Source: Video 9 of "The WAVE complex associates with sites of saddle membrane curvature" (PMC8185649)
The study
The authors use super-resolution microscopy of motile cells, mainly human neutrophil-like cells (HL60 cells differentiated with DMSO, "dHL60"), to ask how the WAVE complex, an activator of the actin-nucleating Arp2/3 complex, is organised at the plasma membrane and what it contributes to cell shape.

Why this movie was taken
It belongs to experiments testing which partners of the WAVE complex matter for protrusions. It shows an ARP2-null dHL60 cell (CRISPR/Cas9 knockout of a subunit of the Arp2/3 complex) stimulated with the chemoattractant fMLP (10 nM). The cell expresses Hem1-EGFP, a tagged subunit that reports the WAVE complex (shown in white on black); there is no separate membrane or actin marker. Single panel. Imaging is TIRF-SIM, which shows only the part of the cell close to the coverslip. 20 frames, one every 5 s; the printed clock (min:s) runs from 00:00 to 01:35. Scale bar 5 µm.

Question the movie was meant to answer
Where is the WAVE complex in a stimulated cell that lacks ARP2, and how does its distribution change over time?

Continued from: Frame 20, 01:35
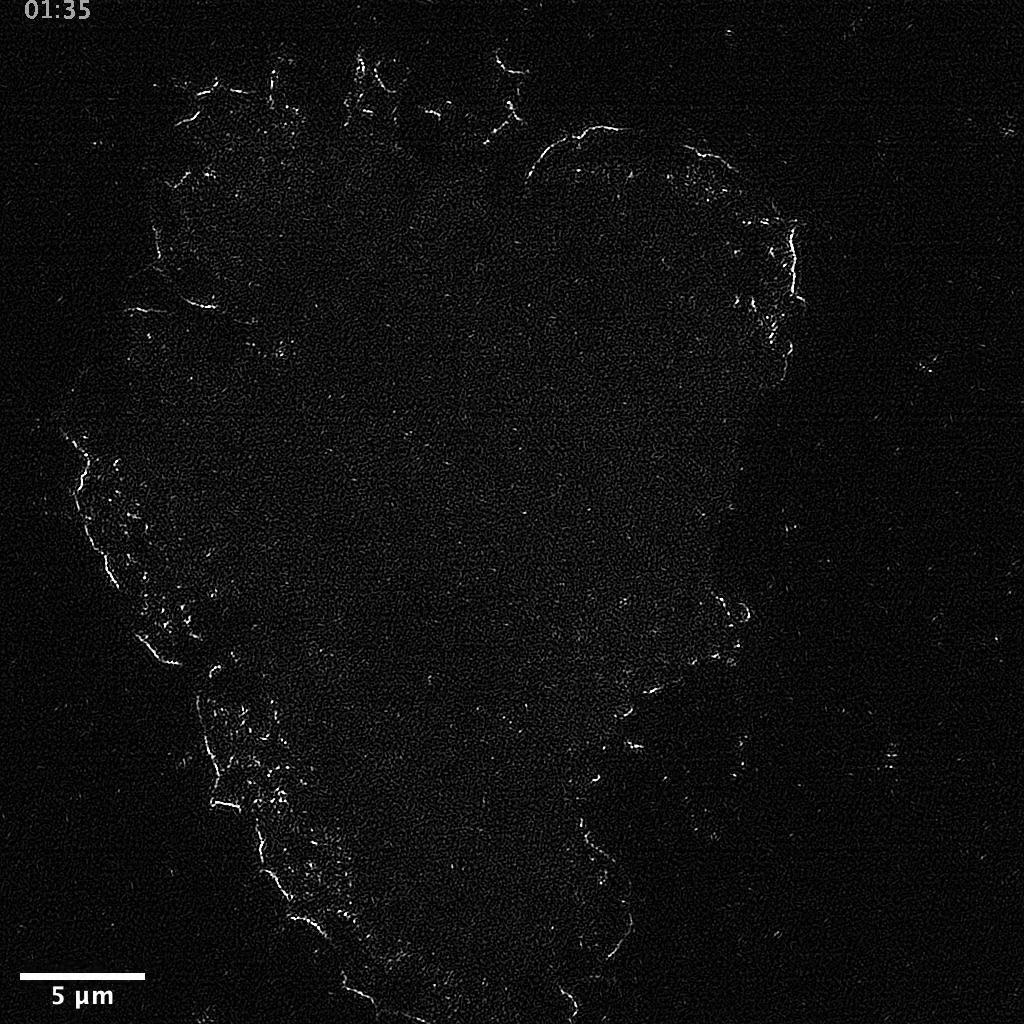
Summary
In this stimulated neutrophil-like cell, membrane signalling, probably through Rac, recruits WAVE even though its main effector, Arp2/3, is disrupted. At 00:00, Hem1 lies in thin, interrupted lines at the edge of the cell's diffuse Hem1 signal, with dense puncta fields inside both flanks and little on the central ventral membrane. The lines are mobile. By 00:30, WAVE has left and rejoined parts of the taper and follows separate lobes outward. It joins into a nearly continuous line of about 12 µm along the taper by 00:50. By 01:05 a gap splits that line, while a rim of about 10 µm forms on the opposite upper lobe. From 01:10 the taper line breaks into stepped segments around a pointed protrusion. By 01:35 several margins have advanced 3-4 µm, the footprint has grown by about half (a minimum, because the taper's tip leaves the field after about 00:45), and the inner field on the flank opposite the taper line has largely dispersed. The cell therefore spreads through several separate protrusions without one consolidated front. The force is unseen; remaining actin or pressure are candidates. In fibroblasts, loss of Arp3 also increased spreading, with numerous filopodia and more FMNL2/3 formin (PMC7882613).

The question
WAVE lies mainly in thin lines along the cell edge, with puncta just inside and little across the centre (all frames). Its distribution is dynamic: lines move outward, join (00:50, 01:05), then break or fade (01:35), while inner puncta thin unevenly. The movie answers the question clearly for this cell's TIRF-visible membrane, and shows that recruitment, line formation and redistribution can occur without ARP2. The diffuse Hem1 supports the edge position and, where it persists under fading clusters, argues for WAVE release or dispersal over membrane lifting, but a membrane marker would be firmer. Brightness changes between 00:30 and 00:35 are confounded by a focus change. One cell cannot show what ARP2 loss changed. In a companion movie of an fMLP-treated dHL60 cell with no reported knockout, half of the clustered Hem1 sits within about 20-70° of the perimeter, against roughly 90-120° here, which hints at less consolidation. However, a wild-type cell in another companion movie, labelled for IRSp53, also protrudes at several sites, so this needs many cells.

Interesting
1. WAVE-rich margins tend to advance. The upper lobe and taper-side flank move out 3-4 µm, whereas the side between the upper lobe and the inward-curving edge loses most WAVE and draws back about 1 µm, mainly from 00:40 to 01:00. Around the whole edge, the WAVE-richest third advances about 0.4 µm per 15 s and the poorest about 0.2 µm, a weak correlation, and the tip advances while losing WAVE at 00:15. WAVE could promote protrusion independently of Arp2/3, or simply follow advancing membrane. The cause is unknown. Test: add a membrane marker, measure which comes first, and remove Hem1 in ARP2-null cells.

2. Puncta persist behind advancing lines on the taper-side flank (00:50–01:35). They could be left-behind complexes, a supply for the edge, or ventral folds. Similar puncta trail the front in the companion cell with no reported knockout, so they are probably not a product of ARP2 loss. Confidence is moderate that the band persists, low on its meaning. Test: single-molecule tracking or photoconversion with a membrane marker.

3. The top margin breaks into short lines, several pointing outward (01:05, 01:35). WAVE may line the sides of narrow protrusions. Confidence is low. Test: membrane and actin imaging, with formin inhibition.

